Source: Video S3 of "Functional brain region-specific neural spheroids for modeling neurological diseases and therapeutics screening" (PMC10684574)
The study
The authors mix already differentiated neurons and astrocytes derived from human induced pluripotent stem cells in set ratios, let them aggregate without a scaffold in round-bottom low-attachment wells, and use calcium recordings to study the resulting spheroids as brain-region models for disease and drug testing.

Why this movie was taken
It is a live confocal recording at cellular resolution, complementing whole-well plate-reader measurements. It shows one spheroid modelled on the ventral tegmental area (VTA-like): 90% neurons (of which 65% dopaminergic, 5% glutamatergic, 30% GABAergic) and 10% astrocytes, kept about 3 weeks. No drug treatment is stated. The single greyscale channel is the calcium dye Cal6 (brighter when intracellular calcium rises), loaded for 2 h; cell types are not distinguished by colour. According to the methods, imaging was with a spinning disk confocal, 20x water objective, about 55 µm above the well bottom, at 37 °C. One panel; 480 frames at 1.6 frames per second, printed clock 00:00 to 04:59 (min:s). Scale bar 150 µm.

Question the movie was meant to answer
What does the calcium signal do over time in the cells of this spheroid, and how does it compare between different cells and regions?

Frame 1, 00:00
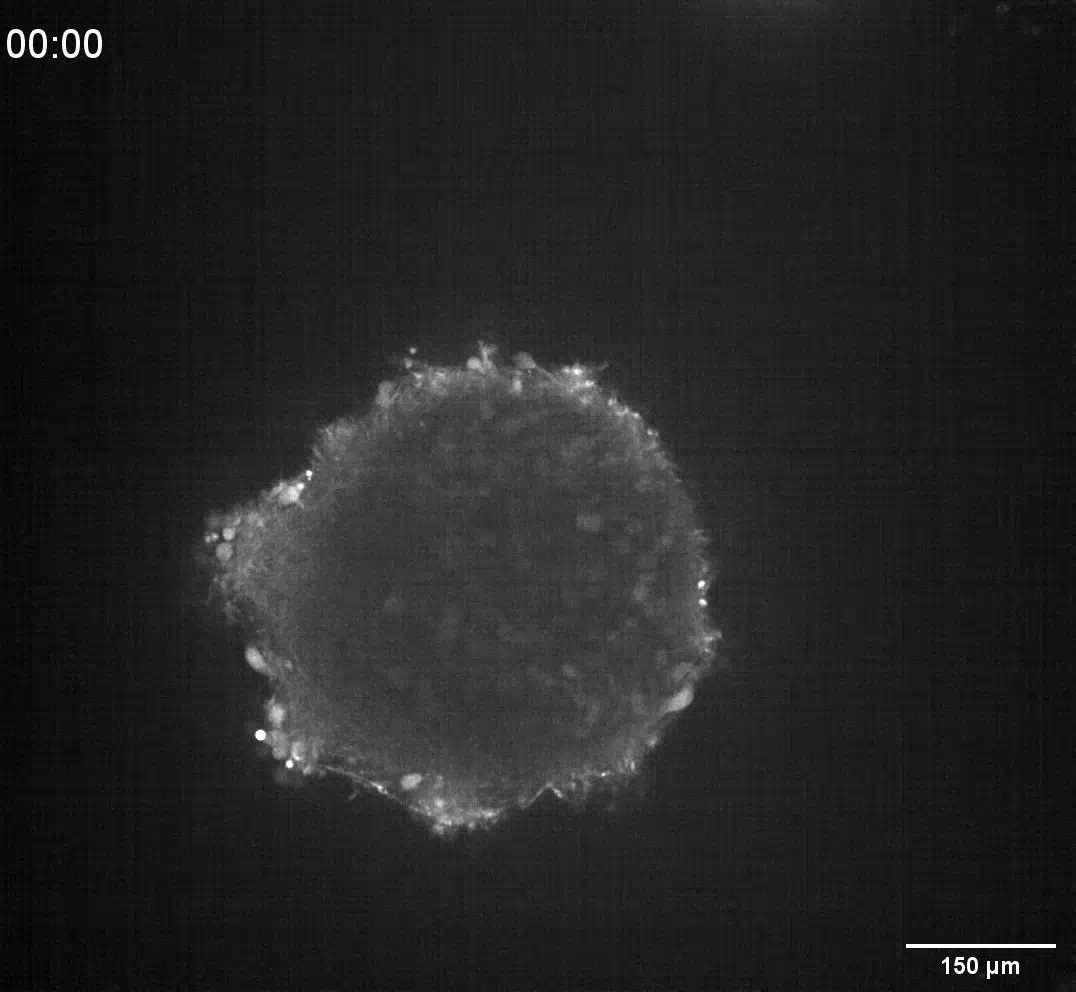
Human iPSC-derived neurons, mostly dopaminergic with GABAergic and a few glutamatergic cells, have packed together with about 10% astrocytes into a ball nearly half a millimetre across. Neurons in such tissue fire spontaneously: action potentials open voltage-gated calcium channels, Cal6 brightens within a fraction of a second, and the signal decays over seconds as pumps and exchangers clear the calcium. Glutamatergic synapses can recruit neighbours into shared bursts, GABAergic cells usually restrain or pattern them (though GABA can excite immature neurons), and astrocytes typically produce slower calcium rises from internal stores. With no drug stated, the recording probes this intrinsic activity, and whether cells act alone or as a network.

At this moment the spheroid looks quiet, probably between events, though one frame cannot separate resting calcium from a transient. Interior somata are only faintly brighter than the diffuse neuropil around them, more discernible toward one flank than the other. At the rim, rounded cell bodies, fine protrusions and a long process along the edge stand out, but better dye access and less scattering there could account for this without higher calcium. The tiny, very bright round bodies at the margin are probably dying cells or fragments holding dye.

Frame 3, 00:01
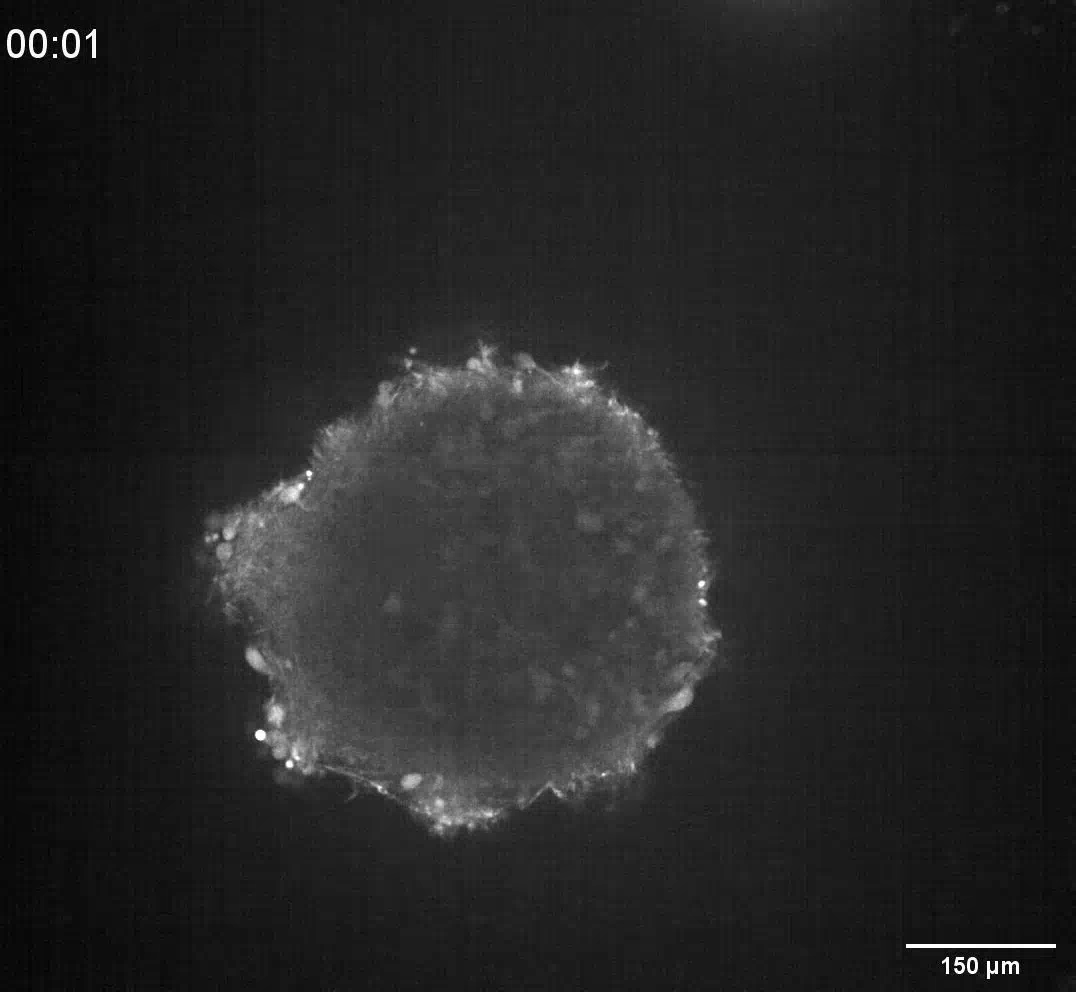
The network is quiet in the first of these steps, but in the second its calcium begins to edge up everywhere at once. Bulge neurites gain about 6% and the interior neuropil about 4%, small but well above the frame-to-frame noise. A shared rise this faint across regions suggests that scattered neurons are starting to fire and excite one another; on its own it does not show that a full burst will follow.

Against that background, individual cells move in different directions. One soma deep in the half with few visible cells gains contrast over the same steps, so it is probably starting its own calcium rise alongside or just ahead of the neuropil. A soma toward the outer side of the opposite flank loses contrast, and that flank's clearest soma eases slightly, as expected of cells clearing calcium from activity before the recording began. Neither cell type nor synaptic cause can be read from these changes. The very bright marginal bodies stay constant, as expected of dying cells or debris rather than active neurons.

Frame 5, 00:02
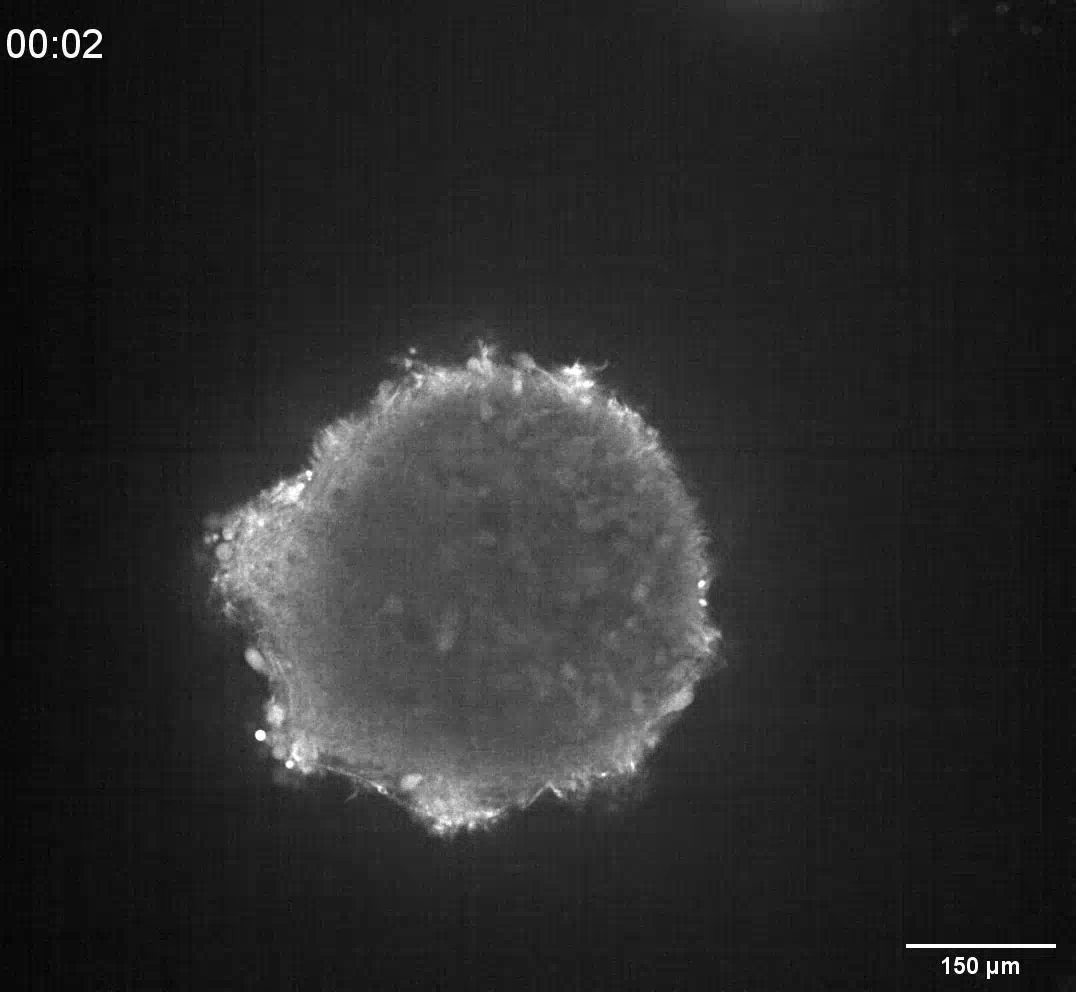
The network has begun a shared burst: calcium climbs across the whole spheroid in about a second, already raised at the first step and higher at the next. Rim, bulge and interior neuropil leave baseline in the same frame, with no wavefront resolved at 0.6 s per frame, so recruitment is fast, as expected from synaptically spread firing opening voltage-gated calcium channels. An astrocyte calcium wave, which travels at roughly 10–20 µm/s in culture (PMC5640625), would need tens of seconds to cross this tissue. Glutamatergic drive is a plausible trigger, but untested here.

The gain is strongest in the fibrous neuropil of the rim and its bulge, probably from densely packed neurites, though better optical access there may exaggerate it. Deep inside, one elongated cell stands out newly, one frame after the neuropil first jumps, so it joins rather than leads. Several small dark spots in the neuropil suggest somata lagging behind or not participating. Some rounded rim cells gain less than a tenth while neurites gain more than half, which argues against a lamp fluctuation. The deep soma that began rising earlier keeps its contrast as its surroundings brighten, so its calcium is still climbing with the network.

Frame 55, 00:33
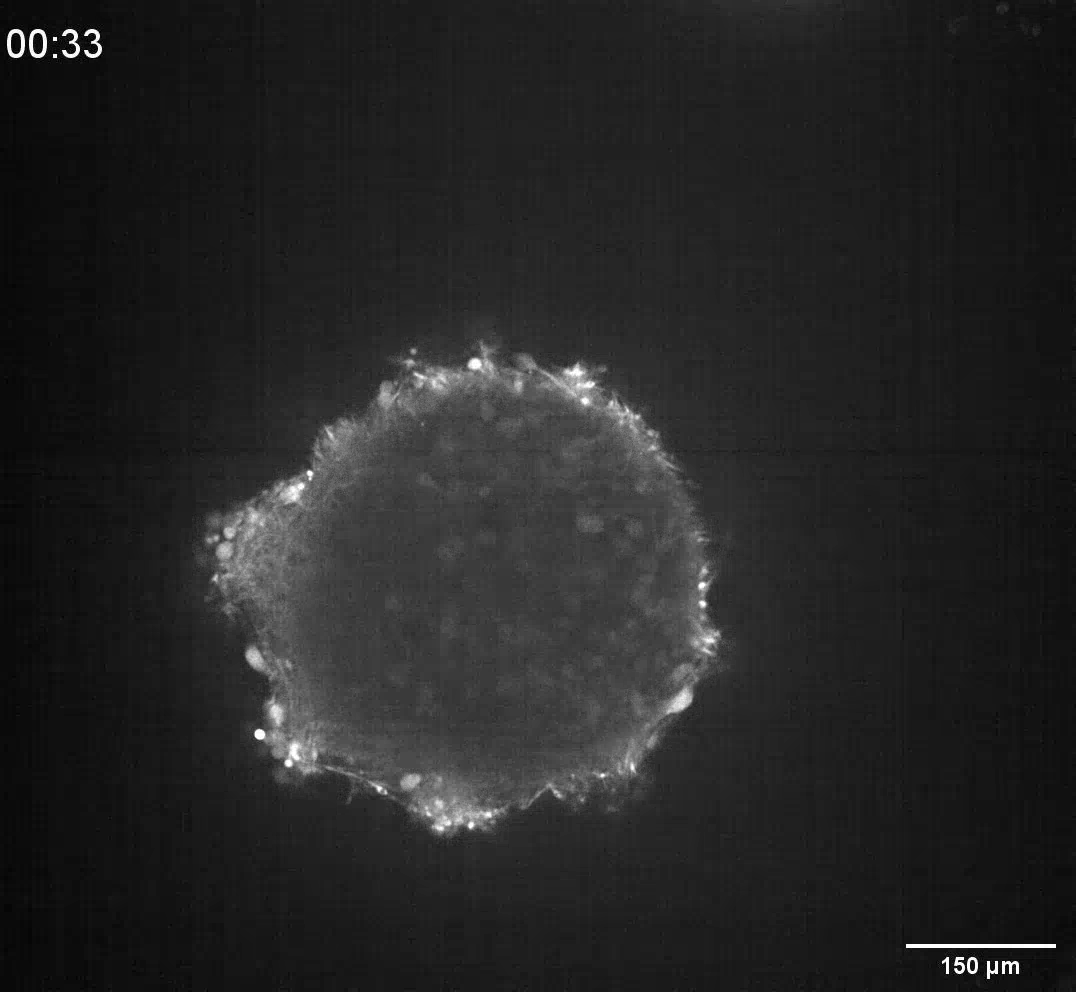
The network has largely collapsed out of its first burst. Neuropil calcium climbs to a plateau within about 4 s, is highest from about 00:06 to 00:18, sags gently, then falls together from about 00:28, dropping to half height near 00:31; by 00:33 the bulge neurites keep only about a quarter of their rise. The plateau shows no separate network peaks, so neurons probably kept firing throughout rather than bursting repeatedly. Firing may have stopped through transmitter depletion, calcium-activated potassium currents or GABAergic inhibition, letting pumps and exchangers clear calcium.

Individual cells follow different timing. The elongated deep cell rises three separate times, peaking near 00:03, 00:09 and 00:17 and falling most of the way back between, although the neuropil around it stays high, which suggests it fires in short bouts. The clearest soma in the cell-rich flank does the reverse: it loses contrast as the burst begins and regains it as the neuropil dims, so it is probably silenced or not recruited while the network fires. A small rounded cell on the upper rim also stays bright at 00:33, indicating slower clearance.

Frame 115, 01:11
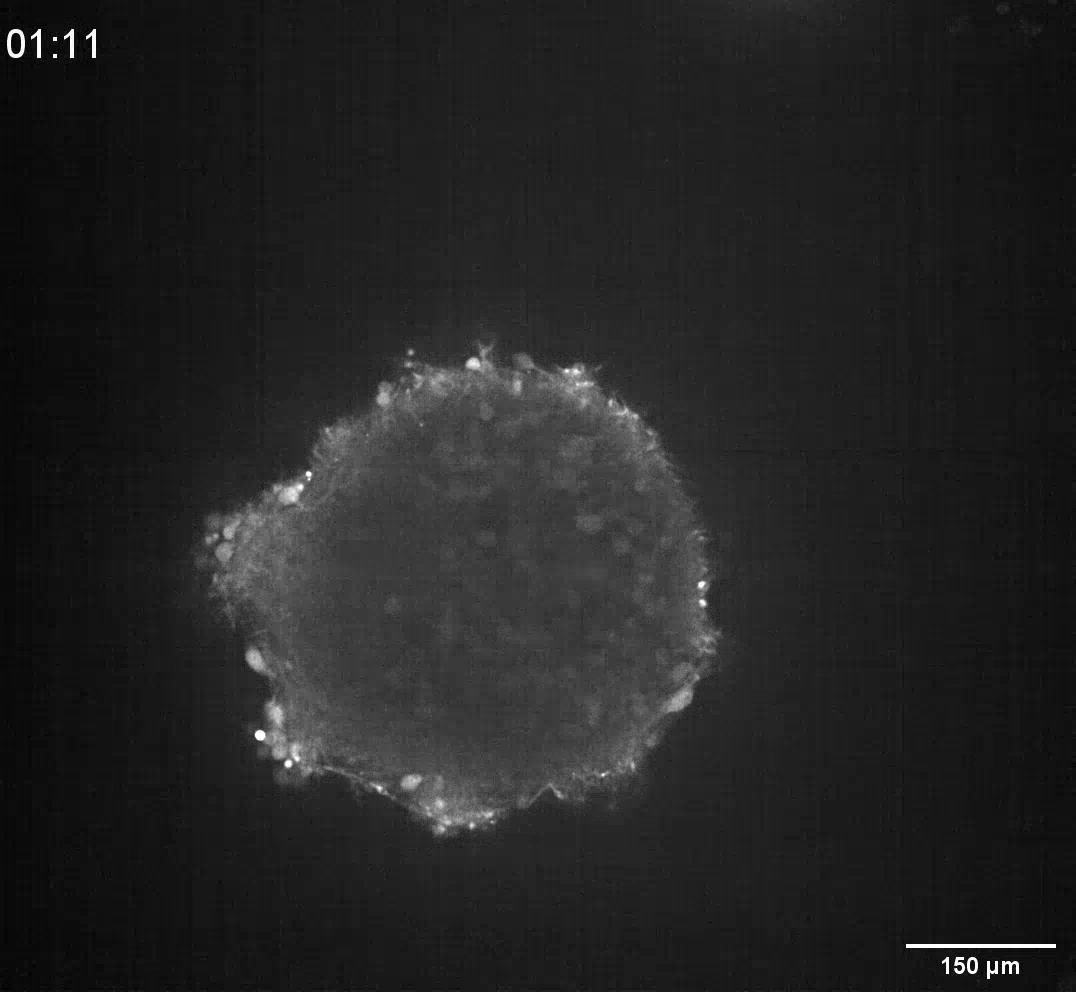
The network spends most of this interval recovering. Calcium in the rim neurites keeps falling, mainly before about 00:46, a slow tail that probably reflects pumps and exchangers clearing a prolonged load. Recovery is not entirely silent. Around 01:02 bulge, rim and interior neuropil rise together by about 6% of a burst, slowly over several seconds, and two flank somata rise with it, one of them as strongly as in the burst. A partial recruitment that fails to spread would explain this.

The clearest soma in the cell-rich flank is active throughout: its calcium peaks near 00:36, 00:44, 00:52, 01:02 and 01:09, every 7–10 s. Because its surroundings hardly change, these are real transients rather than unmasking, and they mark a cell that cycles by itself between bursts, probably a rhythmically firing neuron, though store release in an astrocyte could also repeat. A rounded cell on the upper-left rim also pulses several times. By 01:11 bulge and interior neuropil have both begun to edge up, possibly renewed firing.

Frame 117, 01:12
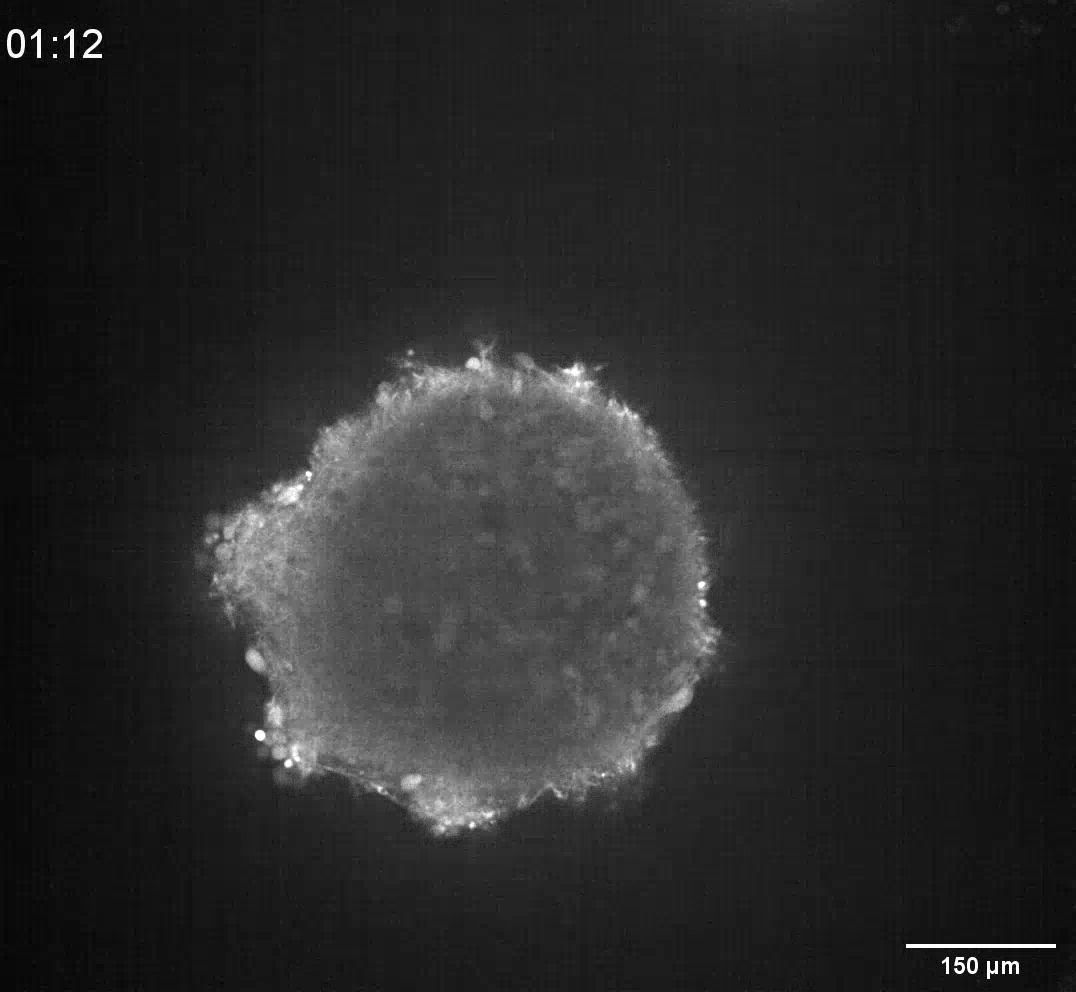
The network fires a second shared burst, about 70 s after the first began. Calcium edges up over the first 0.6 s, then jumps across rim neurites and interior neuropil in the next step, too fast for a typical astrocyte wave and consistent with synaptically recruited neuronal firing. The slight rise at 01:11 now looks like the start of this burst. Bulge, rim and interior neuropil leave baseline in the same frames, so the bulge does not visibly lead; any spread between them is quicker than 0.6 s.

Cells again respond unequally. An elongated deep cell, the one active in the first burst, only begins to stand out once the neuropil has jumped, suggesting repeated participation but not initiation. The clearest soma in the cell-rich flank, which cycled through the recovery, loses contrast as its surroundings brighten. Several rounded rim cells have gained only about a tenth so far, so they are slower or more weakly driven than the neurites. The long pause fits slow recovery of transmitter stores or excitability, though two bursts do not establish a rhythm.

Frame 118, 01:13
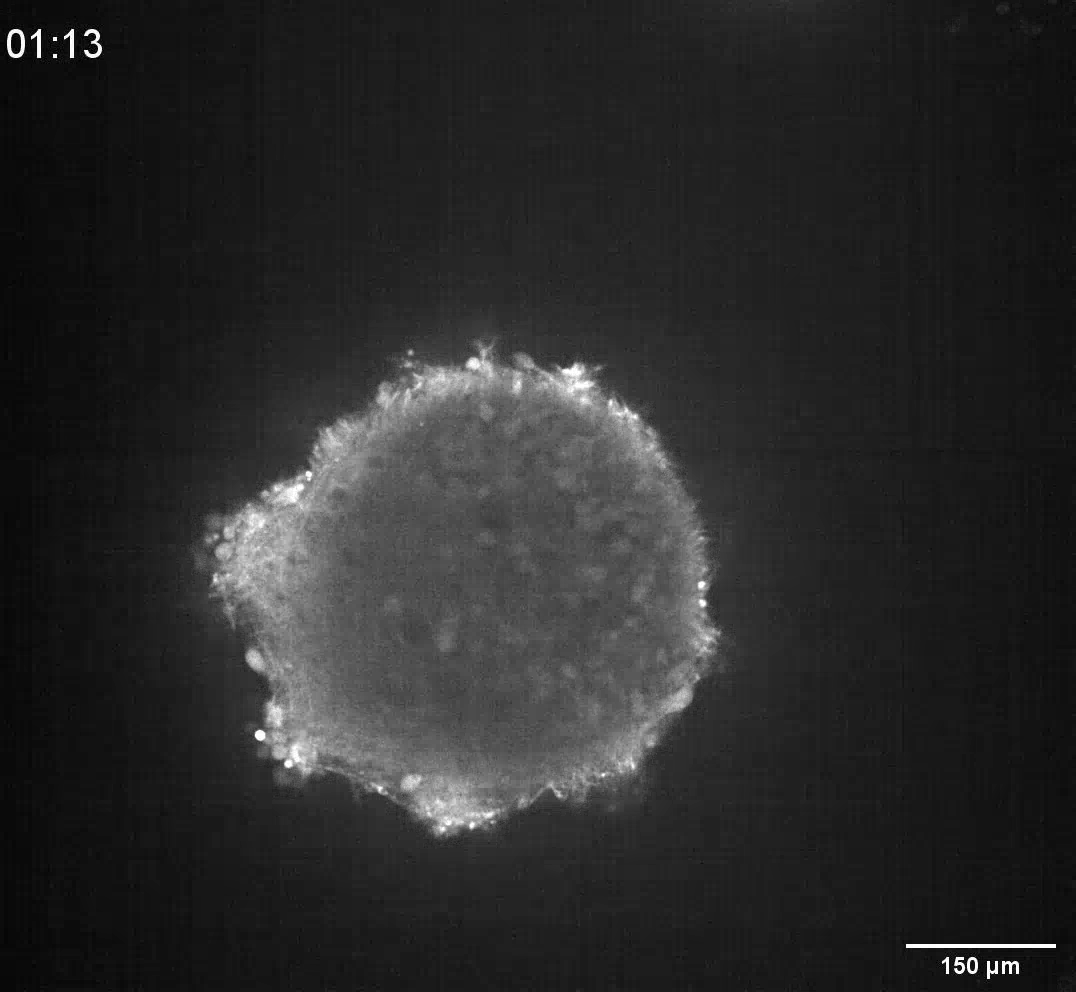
The second burst is still building: over this step, calcium rises further in the rim and bulge neurites and more weakly in the interior neuropil. Calcium entry is therefore still outpacing clearance, probably because the neurons keep firing after recruitment. Cal6 integrates many spikes, so the continued climb does not require more cells to join or firing to speed up.

The elongated deep cell now stands out more clearly, its calcium rising beyond that of the surrounding neuropil. This strengthens the case that it takes part in both bursts, probably as a neuron, though its identity is unlabelled. A few other interior somata also gain contrast, while some central ones blur into their surroundings and small dark spots persist near the upper-left rim. Those dark spots could be weakly responding cells, poorly loaded cells, or nuclei. The large rounded rim cells and bright marginal bodies barely change, so the rise is not simply brighter illumination.

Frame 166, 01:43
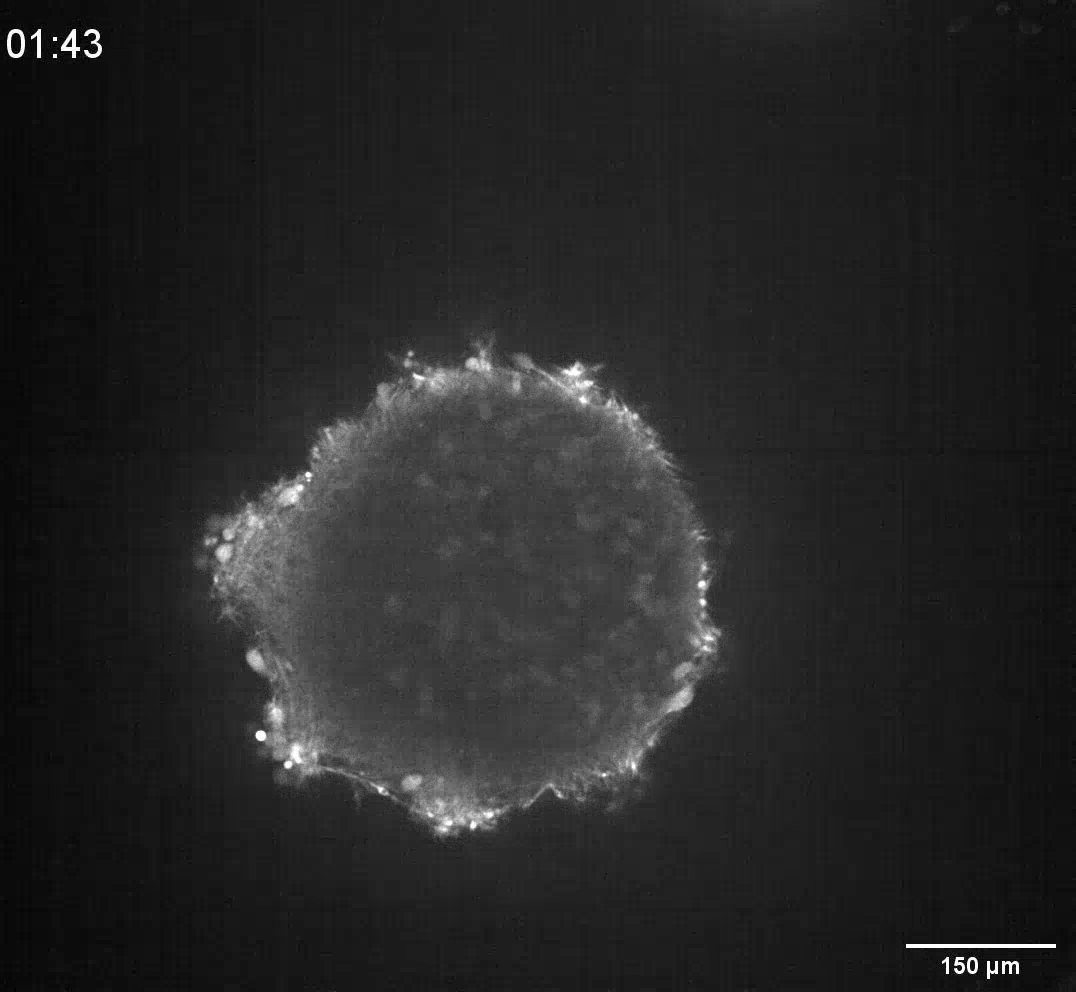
The second burst has ended much as the first did: neurons hold calcium high for nearly half a minute, then let it fall together. Rim and bulge neurites are brightest from about 01:18 to 01:27, the signal eases through 01:38, and it drops to half height near 01:41. Both bursts last about 28 s at half height, suggesting a reproducible stopping process. Slowly building calcium-activated potassium currents or transmitter depletion would fit; in models, spike-driven adaptation alone can end a network burst (PMC5808224). GABAergic inhibition remains possible.

The elongated deep cell again gives three separate transients, near 01:13, 01:20 and 01:25, then stays low while the network is still high. It therefore fires in early bouts and drops out, perhaps through its own adaptation. The clearest soma in the cell-rich flank does the opposite: its regular transients pause once the burst starts, return weakly by about 01:32–01:38 and are distinct again by 01:43, so network firing probably suppresses it or holds it unresponsive.

A rounded cell at the bulge's outer edge nearly doubles its signal, rising about a second after the neurites and falling about 3 s later, so rounded rim cells do respond. It may be a slower neuron or an astrocyte.

